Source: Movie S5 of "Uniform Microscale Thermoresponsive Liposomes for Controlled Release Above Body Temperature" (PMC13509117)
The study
The authors use a microfluidic chip to make uniform water-in-oil-in-water droplets, each with an aqueous core inside a shell of oleic acid and the lipid DPPC. An ethanol-containing medium with the surfactant Pluronic F-127 then extracts the oleic acid to leave a lipid membrane. These are synthetic vesicles; no cells are present.

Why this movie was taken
It is part of the tests of how the liposomes behave when warmed. The text cites it for DPPC vesicles after extraction, either fully extracted or with a transient solvent pocket; the movie's own label does not specify which. The orange-red signal is a fluorescent dye in the aqueous cores (the methods list Alexa Fluor 647-labelled dextran, 10 kDa); the membrane itself is not labelled. Widefield fluorescence, 20× objective, temperature-controlled enclosure. The inset plots temperature against time: 25 °C at 0 min, heating from about 5 min, about 45 °C at 30 min. No scale bar; before extraction, typical cores were about 30 µm across.

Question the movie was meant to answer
What happens, if anything, to the liposomes and their dye as temperature changes, and at what temperatures?

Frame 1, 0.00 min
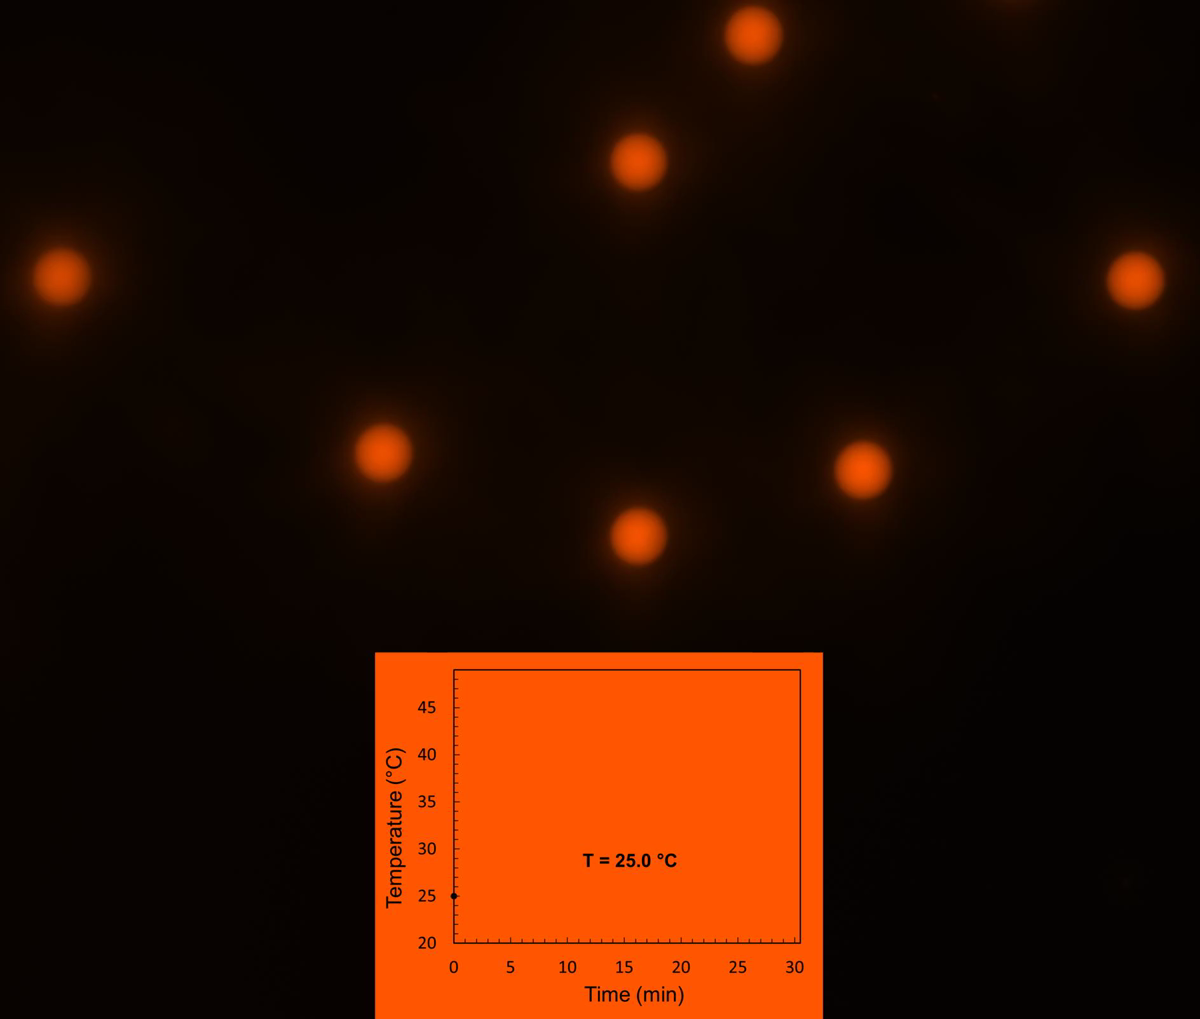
These are synthetic vesicles: a dye-filled aqueous core enclosed by a DPPC membrane, left behind after the ethanol-containing medium drew the oleic acid out of the original shell. The dye, probably the 10 kDa dextran, is a few nanometres across and too large and hydrophilic to cross an intact bilayer, so its fluorescence reports whether the membrane still seals the core. From other work, pure DPPC at 25 °C is in the gel phase, with its chains stiff and tightly packed, and melts to a fluid near 41 °C. Around that transition, gel and fluid domains coexist and packing defects at their boundaries make bilayers leakier. Residual oleic acid, ethanol or Pluronic could shift or broaden the transition. The heating ramp will cross this range, testing whether the membranes hold, leak gradually or rupture.

At the start, still at 25 °C, the vesicles are holding their cargo: seven round cores of nearly equal size, as expected from microfluidic production, shine against dark surrounding medium. Each is brightest at its centre, where widefield imaging collects light through the most dye, so the dye fills the lumen. The unlabelled membrane leaves open whether any vesicle retains a solvent pocket, and slow leakage cannot be judged from one frame.

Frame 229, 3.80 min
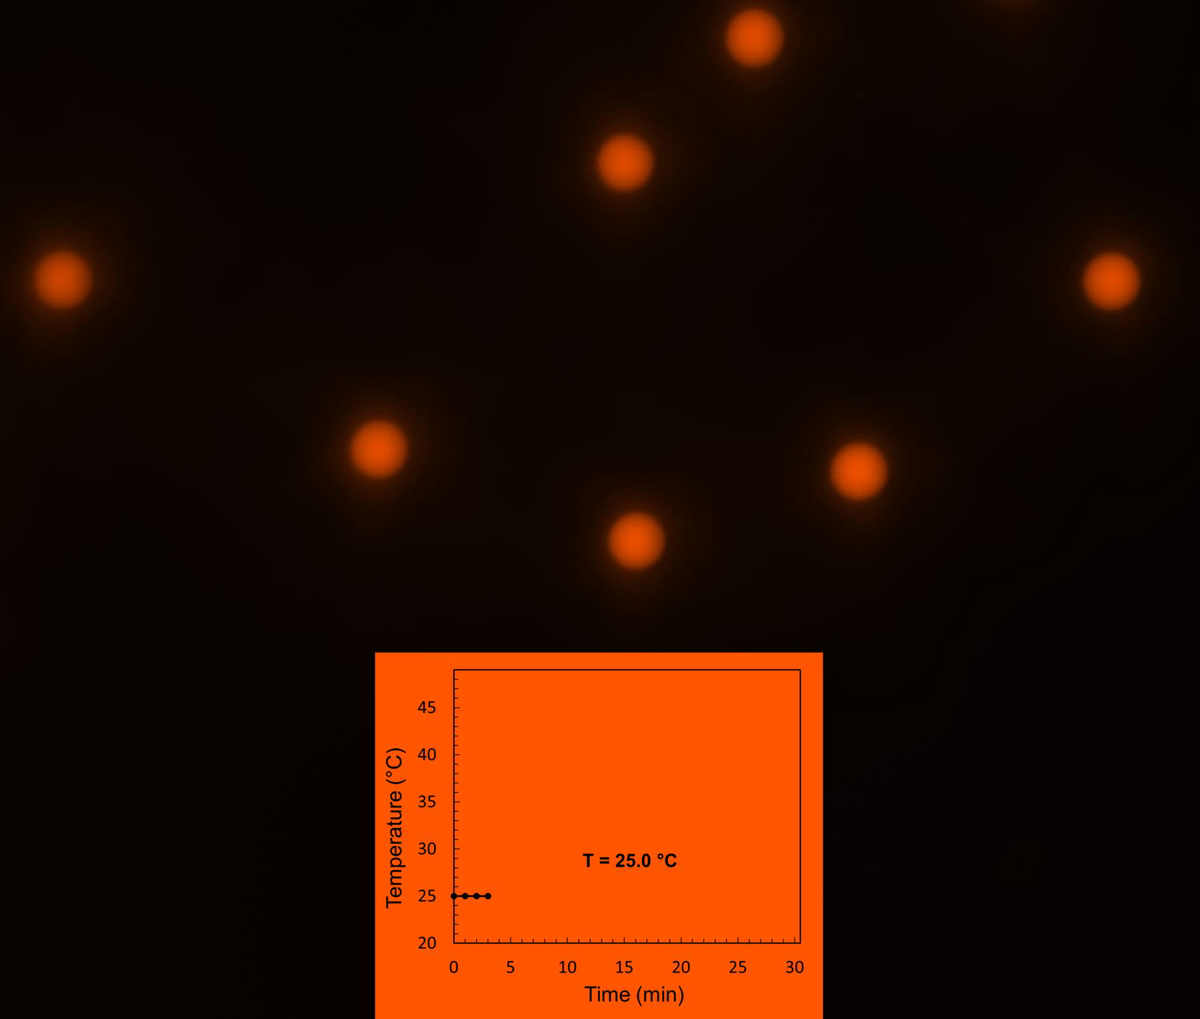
The vesicles keep their dye through this period at a constant 25 °C, which gives the isothermal baseline for the heating to come. All seven cores stay round, sharp-edged and essentially unchanged in diameter, and the medium around them stays dark, so no membrane ruptures and no marked swelling or shrinkage occurs. That fits a sealed DPPC membrane, presumably still in the gel phase, with little net osmotic water flow. Any dimming of the cores is at most slight and shared among them; photobleaching would explain it as well as a very slow leak.

The vesicles also remain free to move. The one farthest right drifts steadily inward by somewhat under half a core diameter, the upper-middle one goes the same way by about half as much, and others barely move. Unequal displacements argue against stage drift alone, and such steady travel exceeds what diffusion would give spheres about 30 µm across, so weak local flow is probably carrying them.

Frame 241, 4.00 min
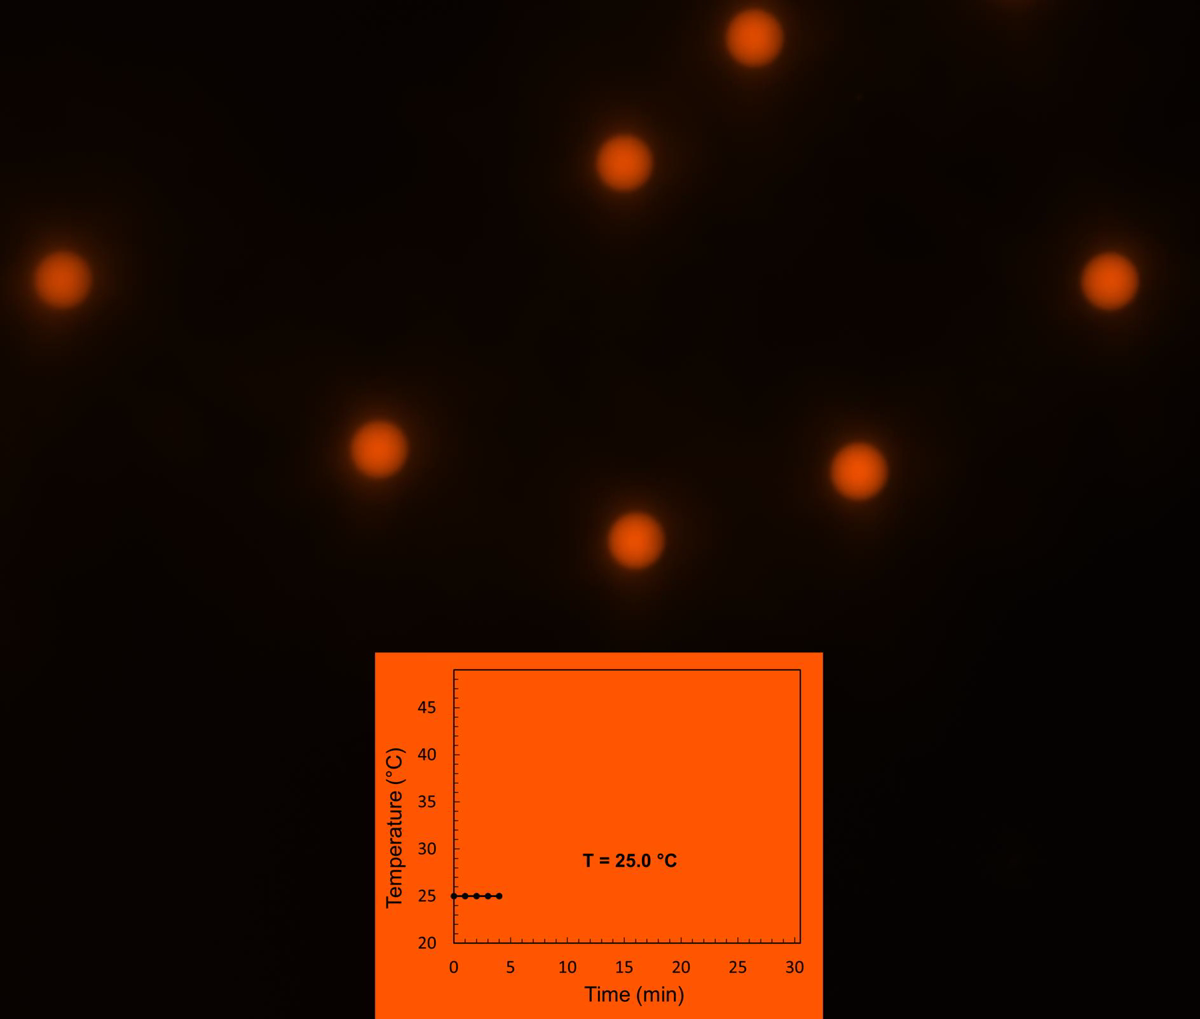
The vesicles keep their cargo sealed over these 12 seconds of the 25 °C hold, with no visible change in their membranes' barrier. All seven cores keep their diameter, round outline and brightness to within frame-to-frame variation, and no dye spreads into the surrounding medium. A ruptured vesicle about 30 µm across would be expected to lose dextran of this size within seconds, so even this short interval argues against any membrane opening wide. It is too short to exclude a slow leak through small defects.

The vesicle farthest right creeps inward by only a few percent of its diameter while most others stay put, so the weak drift noted before probably continues. Heating has not begun, and whatever the membranes do later can be compared with this intact, presumably gel-phase state.

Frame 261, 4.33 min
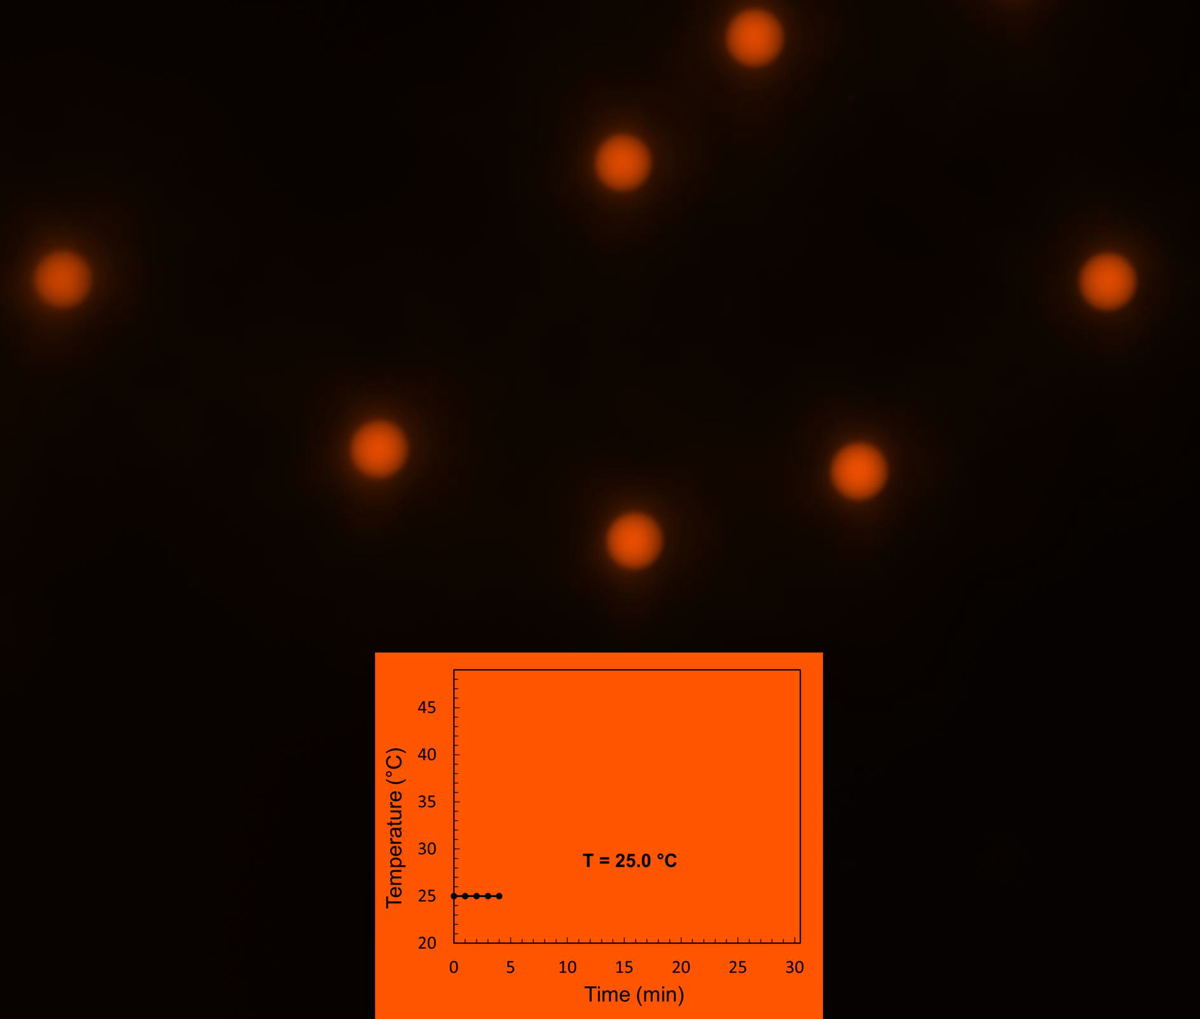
The membranes still seal their cores, and nothing in the vesicles visibly changes over these 20 seconds. All seven cores keep their round outline, diameter and brightness, and the surrounding medium stays dark, so no vesicle ruptures, fuses or visibly leaks dye. That fits DPPC still in its gel phase, well below its known melting point near 41 °C, though the phase is inferred because the membrane is unlabelled.

The temperature still reads 25.0 °C; the plotted points come about once a minute, so a very recent rise would not show yet.

The vesicle farthest right moves inward by about 4% of its diameter, roughly a micrometre if the cores are near 30 µm. Diffusion alone could nearly account for a step that small, but its direction matches the earlier travel, so weak flow probably persists.

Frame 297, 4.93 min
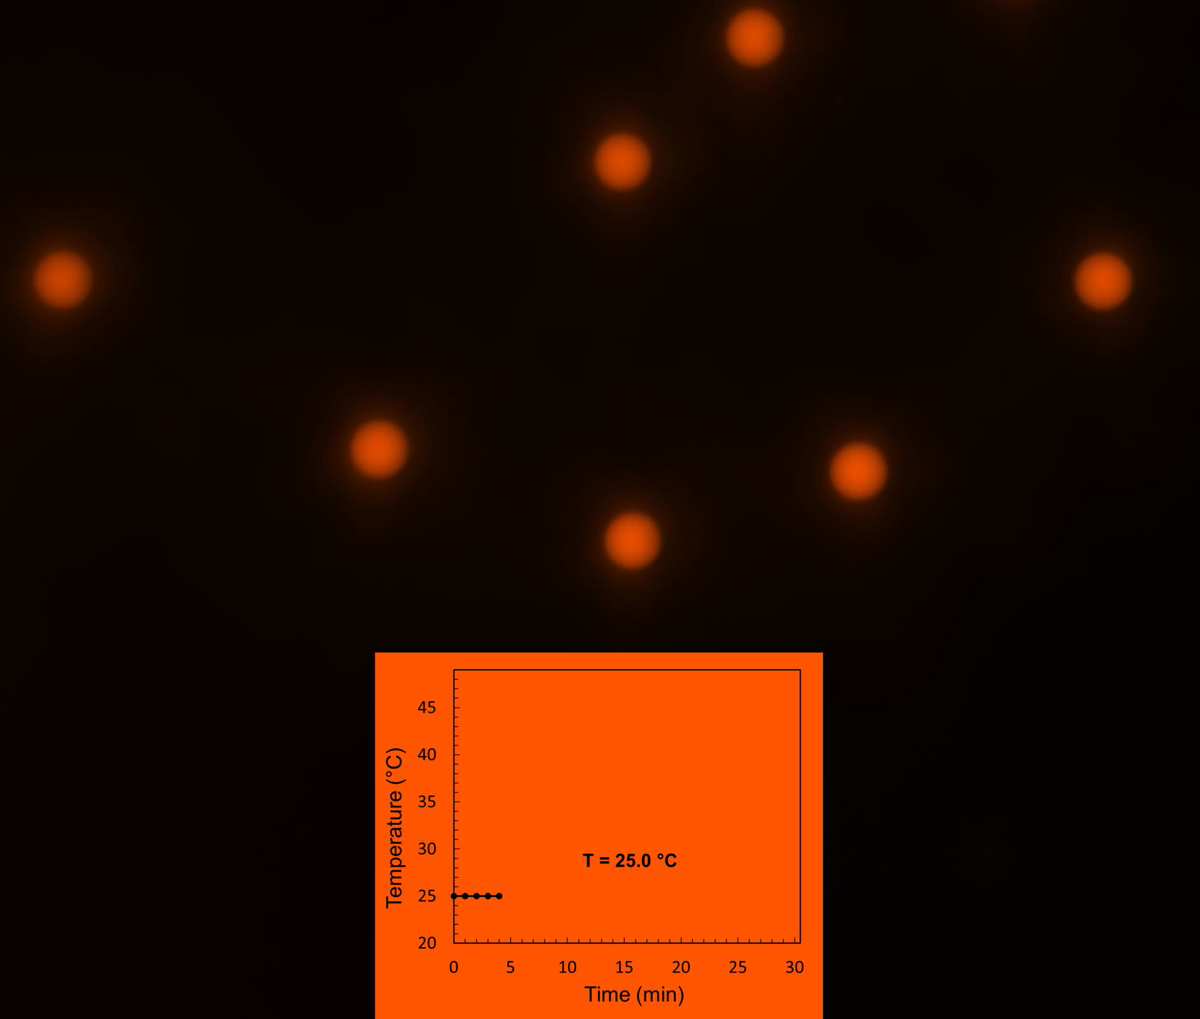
The vesicles still hold their dye as the 25 °C hold approaches its end, with no visible change in how well their membranes seal. All seven cores keep their diameter, round outline and brightness, and the medium stays dark. Almost five minutes without obvious loss now makes fast leakage before heating unlikely in any of them, although a leak of a few percent could still hide within bleaching and frame-to-frame variation. The reading remains 25.0 °C, with the last plotted point at 4 min.

The vesicle farthest right keeps moving inward, by about 8% of its diameter in 36 seconds. That matches its earlier pace and is roughly twice what diffusion would typically give a 30 µm sphere, so the steady rate and direction strengthen the case for weak flow. The lowest and upper-middle vesicles shift the same way by only a few percent, while the others hardly move, perhaps because they rest against or stick to the chamber floor.

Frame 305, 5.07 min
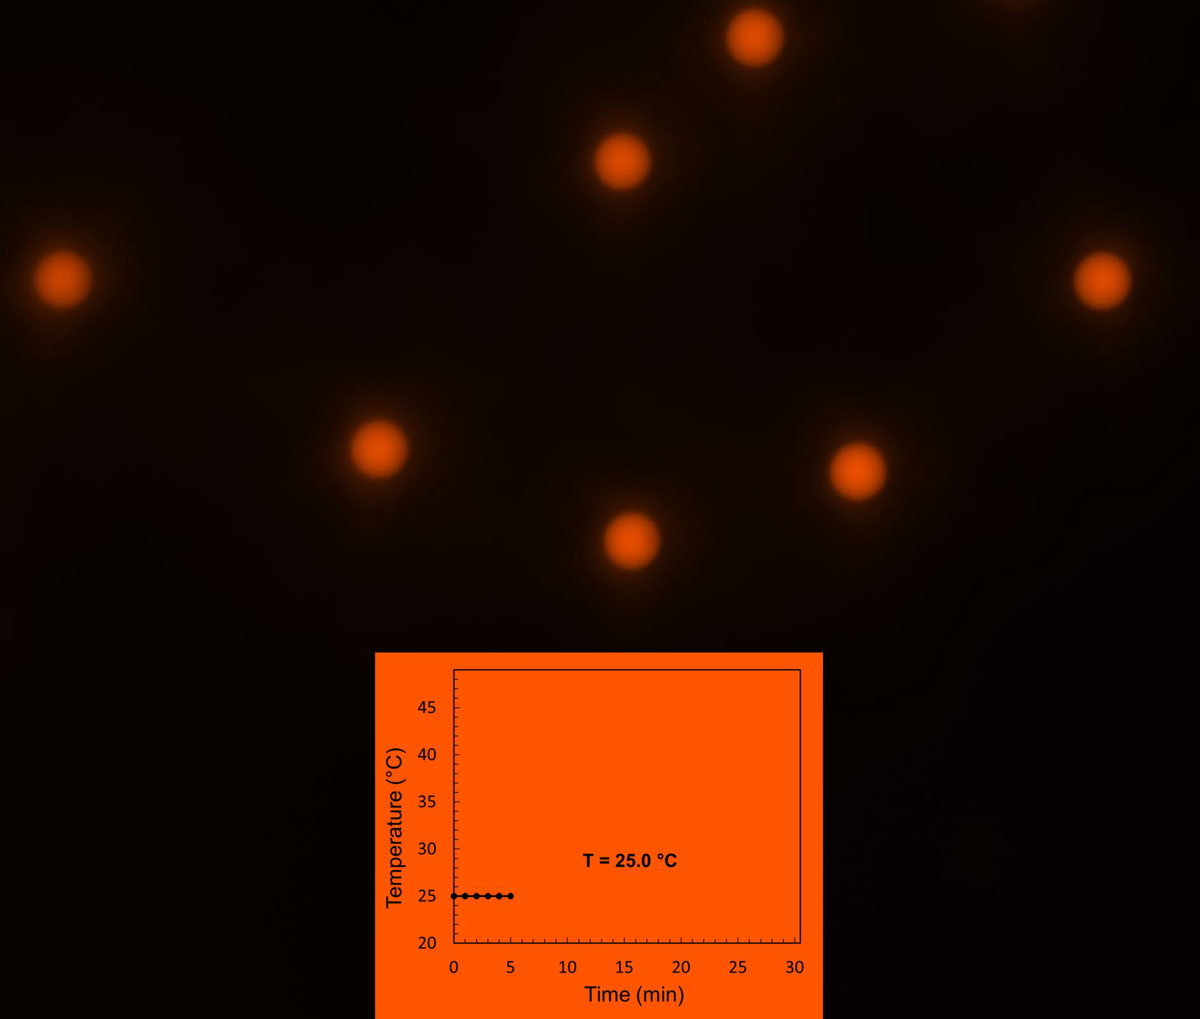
The vesicles reach the five-minute mark with their cargo still sealed, and nothing in them visibly changes over these eight seconds. All seven cores keep their diameter, round outline and brightness, and no dye appears in the surrounding medium. The newly plotted 5 min point still reads 25.0 °C, so this is the end of the recorded isothermal baseline, with the membranes presumably still in the gel phase and no response to heat yet to be expected.

Warming will not necessarily act only at the main melting transition: in other work, pure hydrated DPPC passes from a flat to a rippled gel near 35 °C, so a change in permeability could begin before about 41 °C. The vesicle farthest right shifts by only about 2% of its core diameter, too little in so short a time to separate flow from diffusion.

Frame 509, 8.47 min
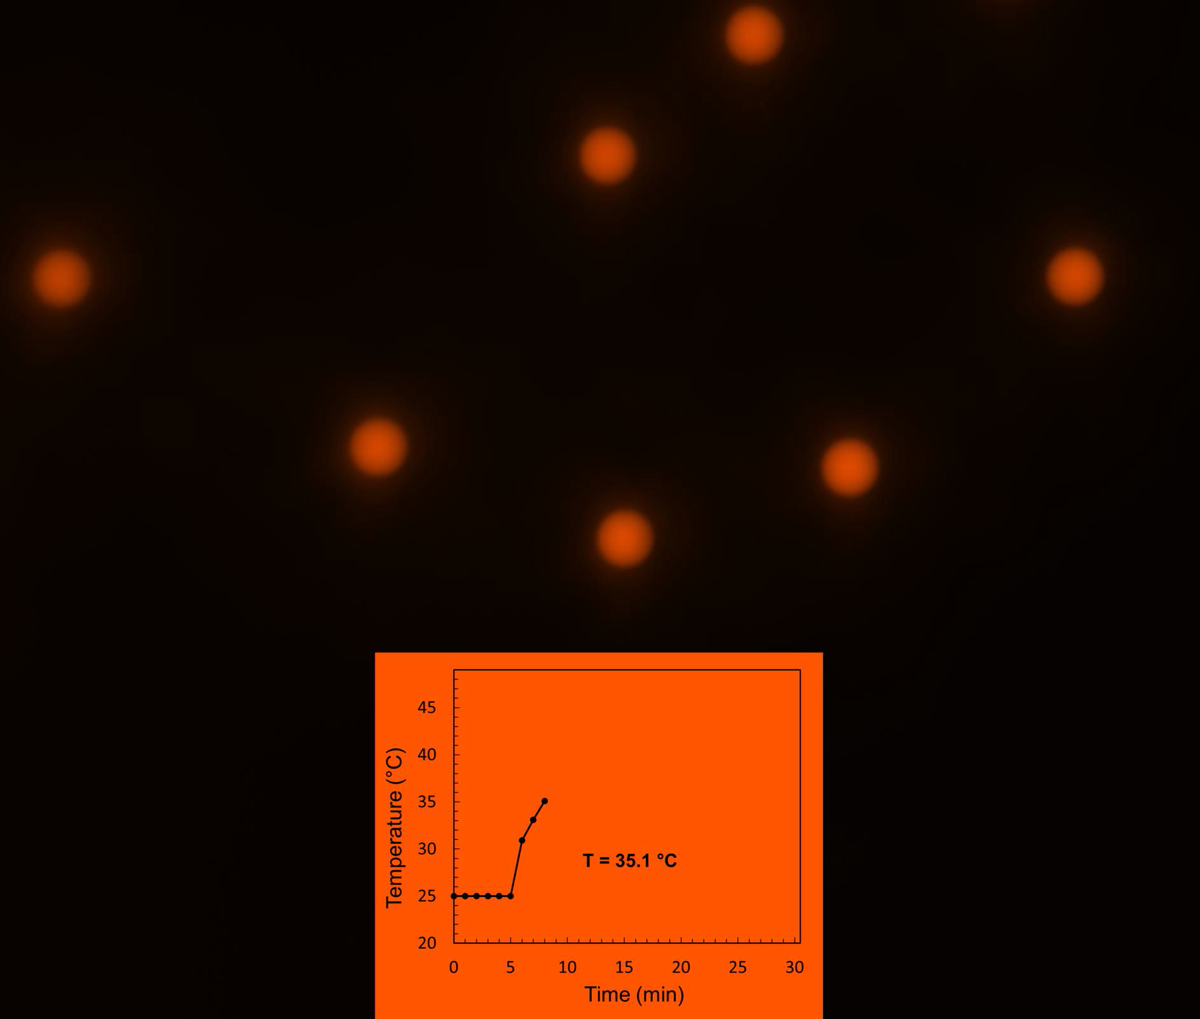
The vesicles keep their cargo sealed through the first ten degrees of warming: the reading climbs to 30.9 °C by 6 min, then about 2 °C per minute to 35.1 °C at 8 min. All seven cores stay round and within measurement error of their starting diameter, and the medium stays dark, so no membrane ruptures or visibly leaks, and no marked osmotic swelling follows. The membranes have just reached the range where pure DPPC turns to the rippled gel; whether these have done so cannot be seen, but any such change has not opened them to the dye.

The cores are now about 10% dimmer than at the start, all to a similar degree. Photobleaching, or lower dye brightness at higher temperature, would explain this more simply than seven equal leaks, though a slow shared leak remains possible.

The vesicle farthest right travels inward by half its diameter, about a fifth faster than before heating (roughly 4.4 against 3.6 µm per minute if the cores are 30 µm across), so warming may have strengthened the weak flow slightly.

